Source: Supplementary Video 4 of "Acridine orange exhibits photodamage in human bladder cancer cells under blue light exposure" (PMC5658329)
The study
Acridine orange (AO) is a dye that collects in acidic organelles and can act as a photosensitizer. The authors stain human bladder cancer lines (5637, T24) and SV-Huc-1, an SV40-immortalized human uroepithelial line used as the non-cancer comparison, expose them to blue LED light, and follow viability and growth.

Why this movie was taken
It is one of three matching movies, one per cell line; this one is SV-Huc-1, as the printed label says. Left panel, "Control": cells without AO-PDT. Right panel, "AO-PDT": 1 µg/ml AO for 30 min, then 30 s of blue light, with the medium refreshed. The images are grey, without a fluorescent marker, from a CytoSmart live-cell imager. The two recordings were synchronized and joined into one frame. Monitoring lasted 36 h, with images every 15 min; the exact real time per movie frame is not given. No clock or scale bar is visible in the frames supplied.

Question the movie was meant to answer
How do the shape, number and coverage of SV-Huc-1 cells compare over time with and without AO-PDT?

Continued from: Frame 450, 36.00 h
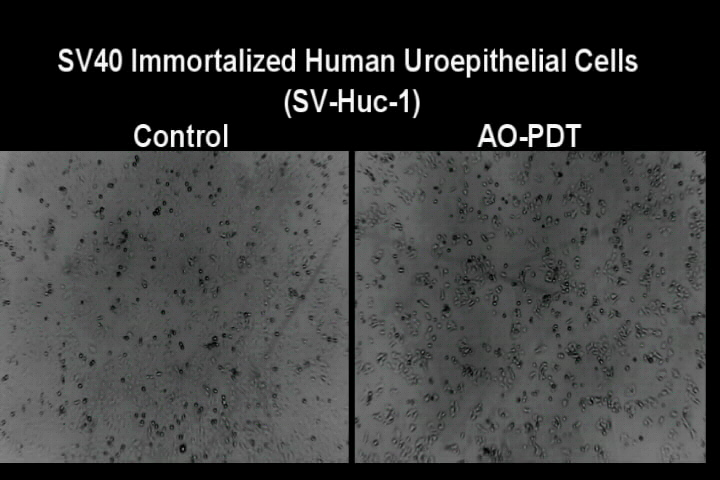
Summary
SV-Huc-1 cells normally attach through integrins, flatten, crawl and divide toward a sheet. AO trapped in acidic organelles generates radicals under blue light that damage lysosomal membranes (PMC8616321), and the resulting injury can impair adhesion, motility, division or survival. Both cultures began subconfluent and alike (0 h), and by 1.44 h no treatment difference was secure. From about 1.8 to 5.5 h a minority of treated cells compacted; one stayed spherical until about 8.3 h, then became lobed and broke into parts by about 11 h. From about 13.5 h fine, changing outlines filled the lower control, probably thin, spread cells. Compact control cells meanwhile moved in small, undirected steps or faded in place, and two showed division-like sequences (about 28–30 h and 33.6–36 h). Treated cells hardly moved: nearly all could be followed over four successive exposures, with shifts of a pixel or less. Most kept open oval or compact outlines, with smooth gaps between clusters and no wave of detachment or fragmentation. Lysosomes and viability were not resolved.

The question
The movie answers partly. Shape and behaviour diverge: the control comes to show compact, mobile cells over fine, probably cellular outlines, whereas treated cells keep distinct outlines and places. Coverage probably rises in the lower control and changes little after AO-PDT, but the control layer has so little contrast that image texture across the whole field does not separate the cultures; the control rise is an inference from shape. Number is not answered: flat control cells cannot be counted, and treated outlines do not visibly decrease, but rising contrast makes more of them detectable over time. In the matching movies of this study, most AO-PDT-treated 5637 and T24 cells shrink to small dark bodies that stay attached, while their controls multiply. Most treated SV-Huc-1 cells do not collapse in that way. Reduced motility with inhibited spreading is the best reading, and mass killing is not shown. One field per condition limits the comparison. The 124 distinct exposures would span about 31 h at 15 min each, so the labelled times may be somewhat long.

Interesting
First, treated cells hold position for more than a day but are not as still as the killed cancer cells. Across about 16 exposures, their image similarity is about 0.85, against 0.97–1.00 in treated 5637 and T24 and about 0.3 in the SV-Huc-1 control. Slow reshaping within clusters suggests that some survive with reduced motility, although contrast changes also lower this value. Confidence is moderate. Propidium iodide, caspase and ATP assays and live actin imaging, with AO-only and light-only controls, would test it.

Second, division-like sequences of rounding, doublet formation and flattening were found only in the control, whereas one treated cell stayed round for more than six hours before becoming lobed. AO-PDT could stall or block mitosis. Confidence is low, because only a few cells were followed closely. A nuclear marker such as H2B-GFP with EdU labelling would decide it.

Third, a few treated cells compact at different times (about 2–4, 23 and 36 h). Uneven dye load or repair could delay injury in some cells. Confidence is low, since focus changes could look similar. Measuring each cell's AO before illumination, then tracking it with lysosomal-integrity and death reporters, would test this.

